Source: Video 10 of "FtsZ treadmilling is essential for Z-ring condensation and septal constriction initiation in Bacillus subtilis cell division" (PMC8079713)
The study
The authors film the cytoskeleton protein FtsZ in live Bacillus subtilis, a rod-shaped bacterium. FtsZ filaments move by treadmilling (growing at one end, shrinking at the other) and form a band at mid-cell, the Z-ring. The authors ask what treadmilling does at different stages of division.

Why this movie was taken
It is one of several movies of cells treated with PC190723 (PC19), an FtsZ inhibitor known from earlier work to stop treadmilling. Strain SH130 makes FtsZ-GFP from its native locus; the single grey channel shows FtsZ-GFP. Cells lie flat in a microfluidic device with constant flow, probably in rich medium at 37 °C with 10 µM PC19. One panel, one frame per minute. The clock (hours:minutes) runs from -00:10 to 00:46; zero is probably the arrival of the drug, and "+PC19" marks treatment. Scale bar 5 µm.

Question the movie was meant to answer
Does the FtsZ-GFP pattern, including Z-rings already present, change after PC19 is added, and do all rings behave alike?

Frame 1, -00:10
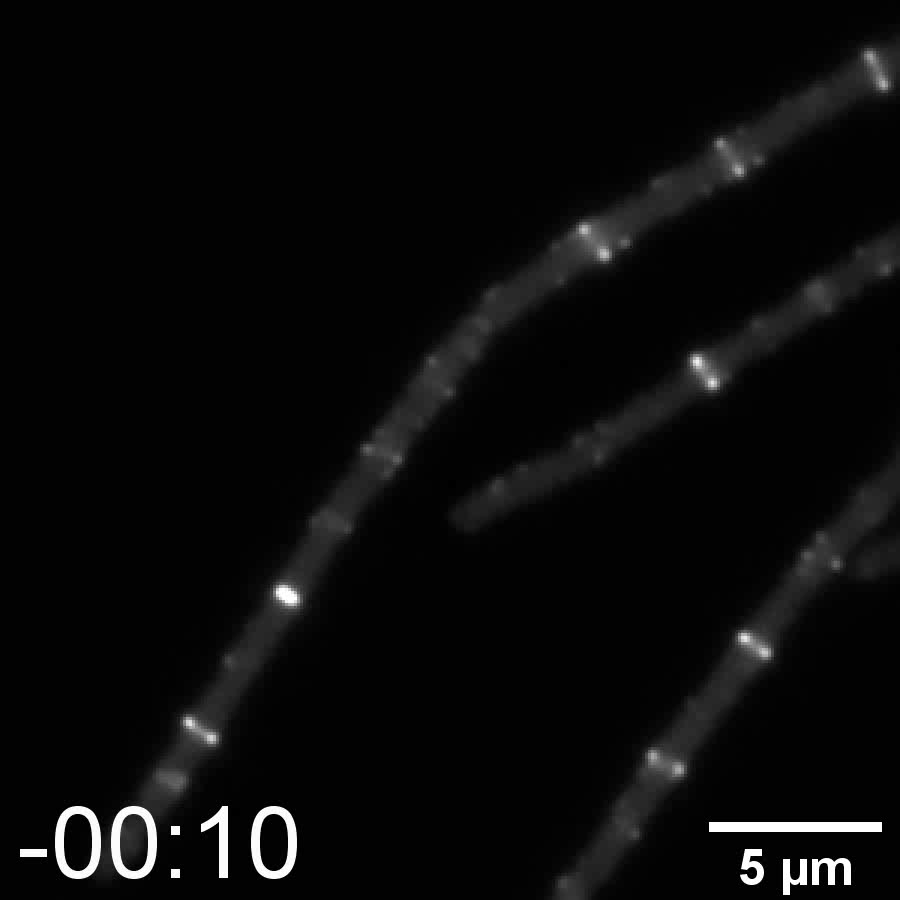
These chains of rod-shaped Bacillus subtilis are dividing asynchronously, so a single untreated moment captures FtsZ at several stages of its cycle. FtsZ, a tubulin homologue, polymerises with GTP into short filaments that membrane anchors such as FtsA hold to the inner face of the membrane. From other work, these filaments treadmill around the circumference, gather at mid-cell between the segregated chromosomes with help from bundling proteins, and condense into a Z-ring that directs septal wall synthesis. One frame per minute is too slow to follow treadmilling itself, so the movie tests its consequences: PC19, which stabilises FtsZ polymers, should reveal which assemblies depend on continuous subunit turnover.

Ten minutes before time zero, FtsZ-GFP forms sharp full-width bands, brightest at the two cell edges, as expected of a ring seen side-on. Elsewhere it is still in loose, dim bands and scattered spots, probably assembling rings, although some could be remnants of finished divisions. In the long chain, one ring has closed to a compact, very bright spot narrower than the cell, so its septum is probably well into constriction. The dim glow filling the cells is probably mostly unassembled FtsZ, the pool that filaments exchange with.

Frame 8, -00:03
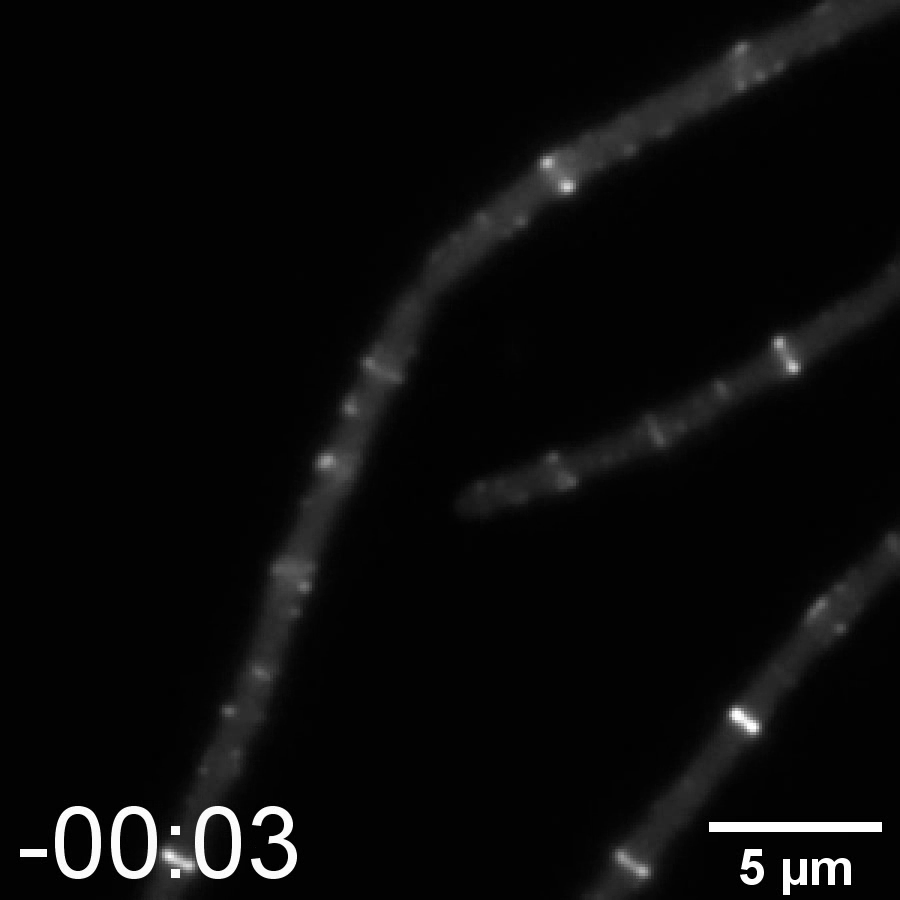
Before any drug arrives, the cells carry FtsZ through its normal cycle, which sets the untreated baseline. In the long chain, the compact ring suspected of constricting shrinks and fades over about five minutes to a dim dot, supporting late septal closure with FtsZ released as the ring finishes. In the lower chain, the brighter ring narrows slightly and intensifies, probably because filaments crowd onto a shorter circumference as its septum starts inward.

Younger assemblies behave differently. Near the free end of the middle chain, scattered FtsZ gathers into two faint bands, one of which tightens and then loosens again. Such fluctuation suggests that short filaments come and go before bundling and septal synthesis stabilise a ring.

The cells grow throughout: neighbouring rings in the lower chain move about a quarter farther apart in seven minutes, a doubling time near 23 minutes. FtsZ bands therefore slide past as growth pushes the chains along.

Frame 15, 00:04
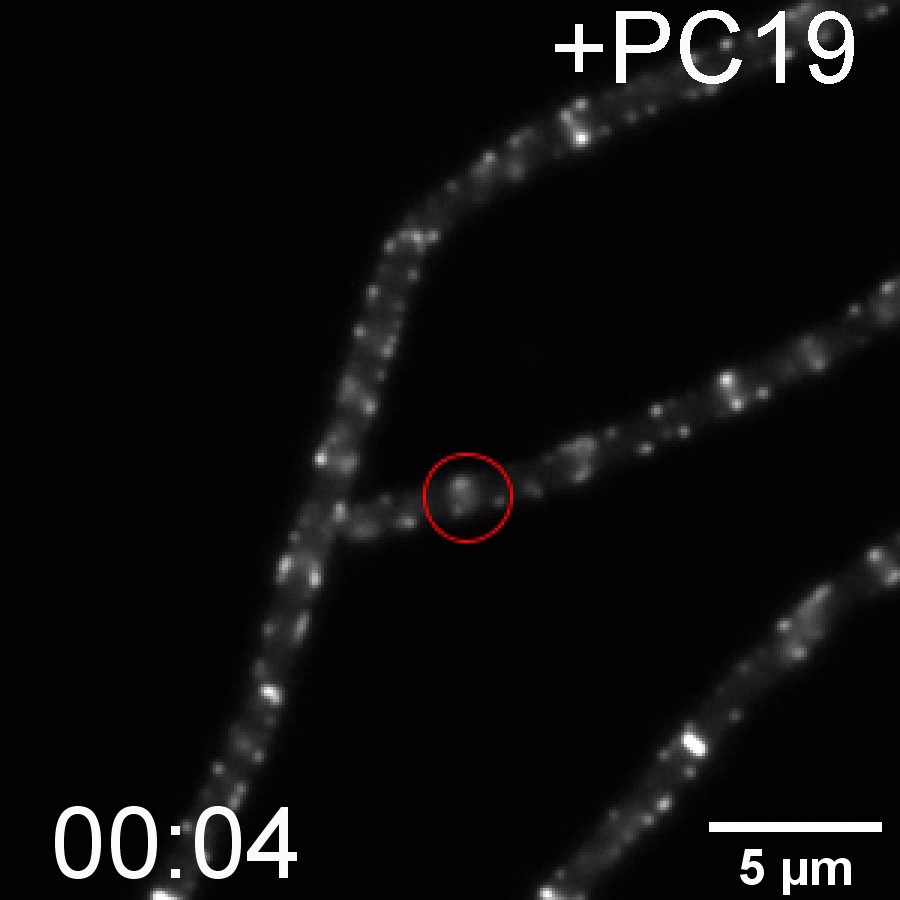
PC19 shifts FtsZ from its free pool into polymer along the whole cell length within one minute. At 00:00 the cells still have a smooth glow with a few bands; by 00:01 membrane-associated foci have more than doubled in density and the glow between them has dimmed by about 15%, supporting the earlier reading of it as unassembled FtsZ. From other work, PC19 favours the polymerising conformation of FtsZ and arrests treadmilling within seconds [PMC10994842], so filaments probably nucleate everywhere and persist, overriding the usual preference for mid-cell. The arrest itself is not resolved at this frame rate.

Existing assemblies already differ. The lower chain's dense ring keeps narrowing, from about 1.0 µm at -00:03 to 0.84 µm, whereas full-width rings in the other chains persist but become uneven, with foci beside them. The long chain's nearly closed ring, almost gone at -00:01, brightens again into a short bar by 00:01, so PC19 probably builds or retains polymer at a septum that FtsZ was leaving. In the middle chain, the young bands had faded before the drug while glow rose slightly in the chains, perhaps through the medium change or ordinary turnover; afterwards FtsZ accumulates at the circled site as a broad, loose patch, not a tight ring. Growth continues, pushing this chain's tip against its neighbour.

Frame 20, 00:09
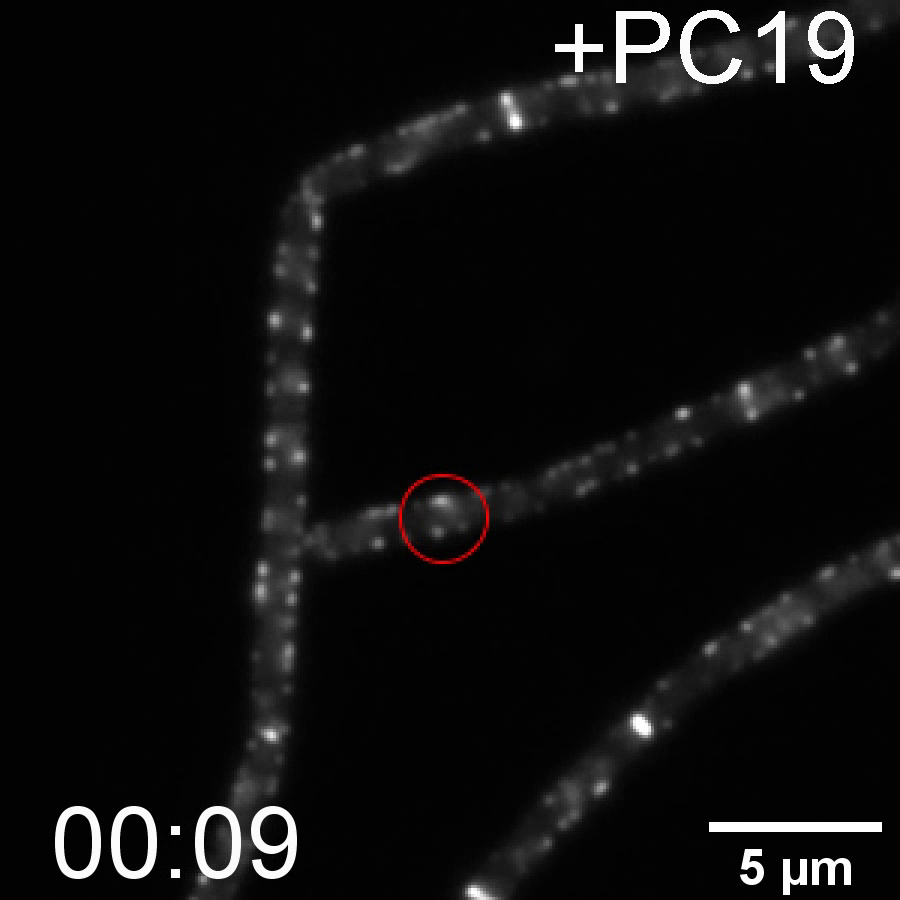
With filaments presumably no longer treadmilling, FtsZ is sorting into two fates. Immature assemblies lose their confinement to one site: in the middle chain, the loose band beyond the circled site breaks into foci strung along the cell by 00:09, and the circled patch stays a few separate spots without tightening. The lower chain's broad band spreads further lengthwise. Stabilised filaments probably stay where they nucleate, so they cannot be gathered and bundled into a narrow ring.

Mature rings hold, and one is still closing. The lower chain's dense ring shortens across the cell from about 0.84 to 0.74 µm while the cell beside it stays about 1.1 µm wide. It started at full width before the drug and has narrowed steadily since, so continued constriction is the likeliest reading. The upper chain's ring, patchy at 00:04, tightens into a sharp, still full-width band, which qualifies the earlier impression that full-width rings simply become uneven. It had probably passed a commitment point, perhaps by recruiting septal synthesis machinery. By contrast, the middle chain's ring loosens, with FtsZ spreading to one side.

The chains keep elongating and pushing, so the drug has not stopped growth.

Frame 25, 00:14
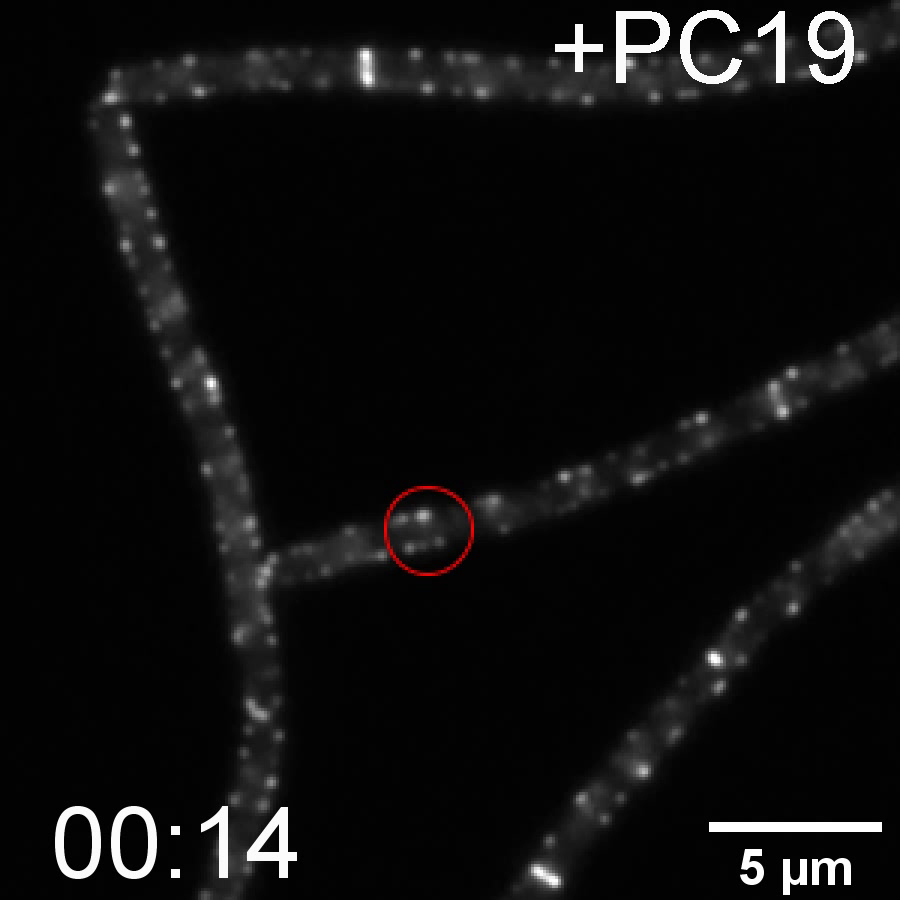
Constriction continues under PC19 once a ring has matured far enough. The lower chain's dense ring, already down to about 0.74 µm at 00:09, shrinks to a spot near 0.5 µm by 00:14, close to the limit of resolution, and about half its FtsZ signal has gone. It narrows at least as fast as before the drug, as expected if septal wall synthesis keeps closing it without normal FtsZ turnover; from other work, septal synthesis continues in B. subtilis after PC19 arrests treadmilling, although the synthases move more slowly [PMC10994842]. Its neighbour and the upper chain's ring remain sharp and close to full width, so they are stable but constrict little, if at all, so far.

The circled FtsZ goes the other way: its loose patch resolves into separate foci on both cell edges, spreading along the cell rather than condensing. The middle chain's other ring regains a narrow, dim band, so the loosening noted earlier was partial and reversible.

The two lower-chain rings move roughly 15% farther apart in five minutes, close to the pre-drug growth rate, so slowed growth is unlikely to explain the failure to condense. Growth also folds the upper chain into a sharp hinge, probably at a junction between cells.

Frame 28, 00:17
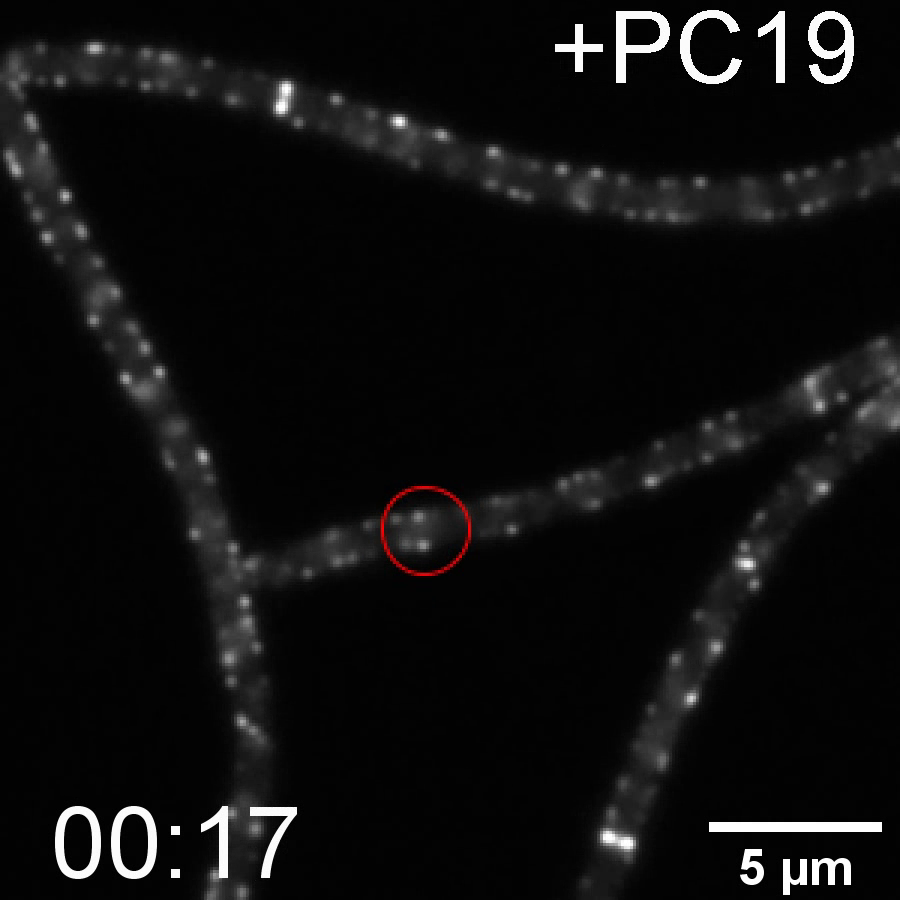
FtsZ at immature sites keeps rearranging without condensing. At the circled site, foci on opposite cell edges briefly line up like a ring seen side-on, but by 00:17 they are again several spots spread along the cell. In the hinged limb of the upper chain, a bright edge focus fades into a broad patch while neighbouring foci shift from minute to minute. This qualifies my suggestion that stabilised filaments stay where they nucleate: some probably still drift or exchange subunits, though cell rolling could also bring different foci into view. What seems missing is movement that gathers them into one band.

Mature rings remain bounded. The upper chain's ring stays dense and begins to shorten, to just under 1.0 µm from about 1.1 µm, which could be the start of constriction. The lower chain's larger ring stays bright with no clear narrowing. The constricting ring persists as a small spot near the cell's midline, so its FtsZ has not left the septum.

The lower chain's two rings separate by another 10% or so in three minutes, showing that growth continues at about the pre-drug rate.

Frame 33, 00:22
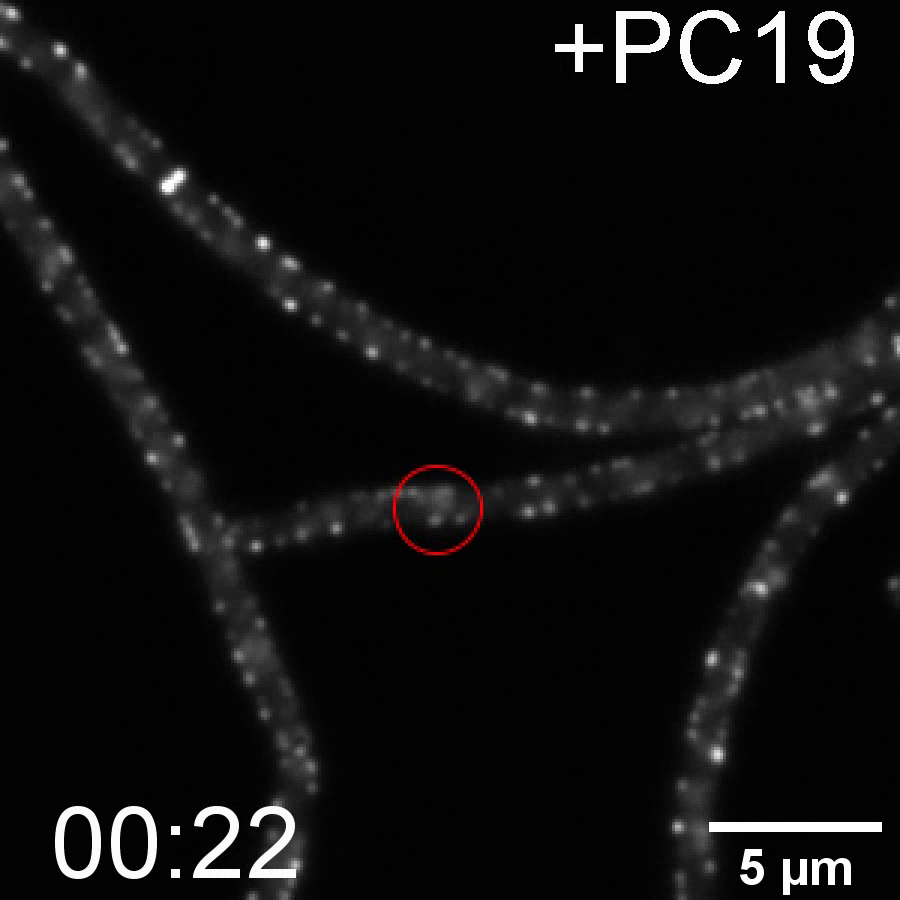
Under PC19, the upper chain's mature ring is constricting. Its paired edge spots draw together into a shorter, brighter bar, from just under 1.0 µm at 00:17 to about 0.87 µm at 00:22, as expected if septal synthesis carries FtsZ inward onto a smaller circumference. The change is smooth while the cell beside it keeps its width, so tilt or rolling as the chain swings is a weaker explanation. In the lower chain, the ring that had closed to a spot dims by roughly a quarter but stays one of that chain's brightest foci, so FtsZ lingers at this septum. Growth carries that chain's brighter ring out of view, so its fate is lost.

Immature FtsZ still cannot condense. The circled site forms paired spots at 00:18, then disperses into a dim patch. The middle chain's other ring turns into two offset edge spots at 00:19 to 00:20 and then leaves view; it had stayed full-width throughout, neither dispersing nor constricting. A bright one-sided focus near the upper ring persists for minutes without becoming a band.

The circled site moves roughly 15% farther from its chain's tip, so elongation continues near its earlier rate.

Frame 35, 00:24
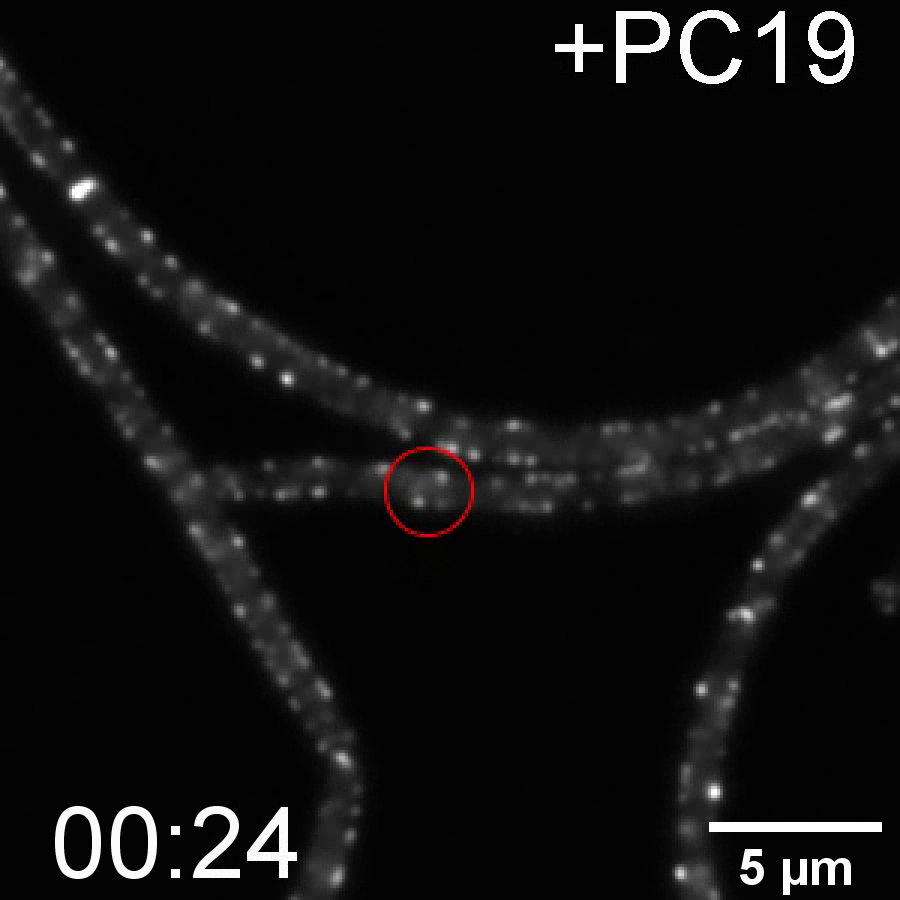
The committed ring and the immature sites stay on separate paths under PC19. The upper chain's ring is now a short, very bright bar of about 0.8 µm, roughly two-thirds of its pre-drug length, and it turns with the chain so that it stays square to the long axis. Keeping this form while the chain swings makes tilt a weaker explanation for the earlier shortening. Any further narrowing in these two minutes is too small to separate from measurement scatter, but the steady trend since about 00:14 makes constriction the best explanation.

At the circled site, the dim patch resolves by 00:24 into two offset foci on opposite edges with haze between them, another rearrangement without condensation. Another site in the middle chain regroups into paired edge spots, but similar pairing has not lasted before.

In the lower chain, two bright foci move about 6% farther apart. If they are fixed to the wall, the cells are elongating near the pre-drug rate, while FtsZ still forms no new compact ring.

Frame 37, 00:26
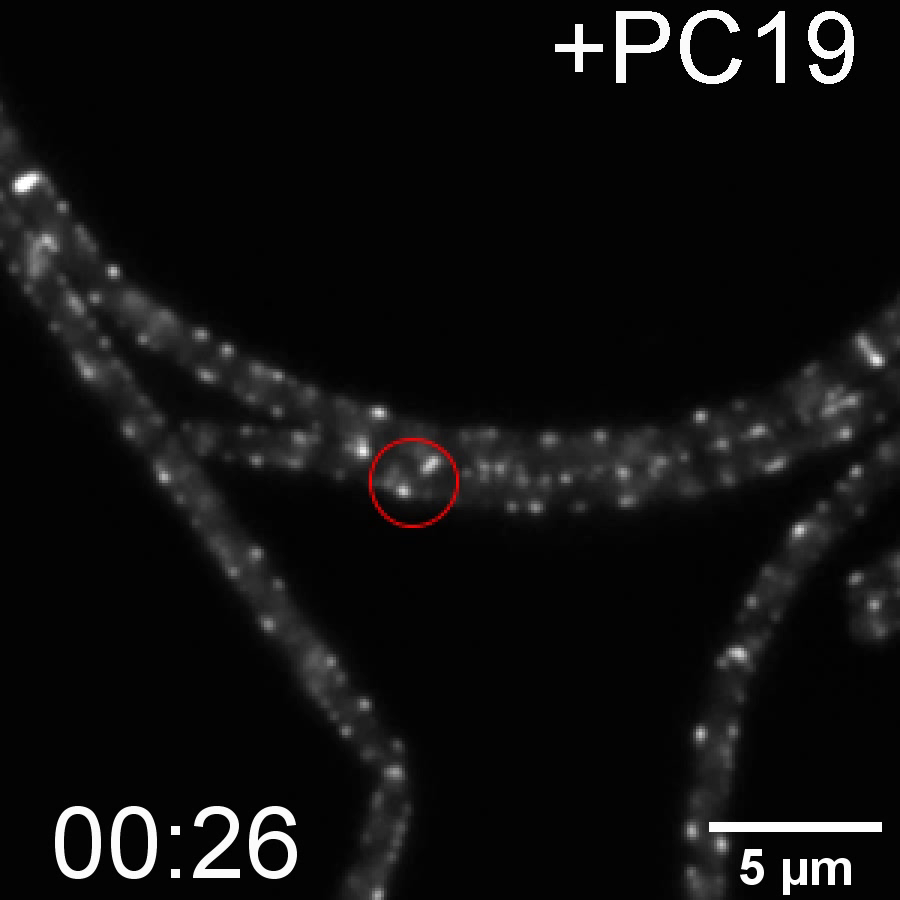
FtsZ can still gather locally under PC19, but at most sites it does not form a ring. At the circled site, one of the two offset foci lengthens into a short, brighter bar at one cell edge; its partner stays opposite but out of line, so material has accumulated without joining around the circumference. An irregular FtsZ patch in the hinged limb also brightens while remaining spread along the cell.

A possible exception lies beyond the circled site, where an uneven, angled cluster in the upper chain straightens by 00:26 into a narrow bar across most of the cell width. It may be a partly mature ring tightening, or rolling may have brought it edge-on. One frame cannot show whether it will last.

The committed ring stays intense and compact, with no measurable further narrowing. The circled site moves roughly 7% farther from its chain tip, so growth continues undiminished.

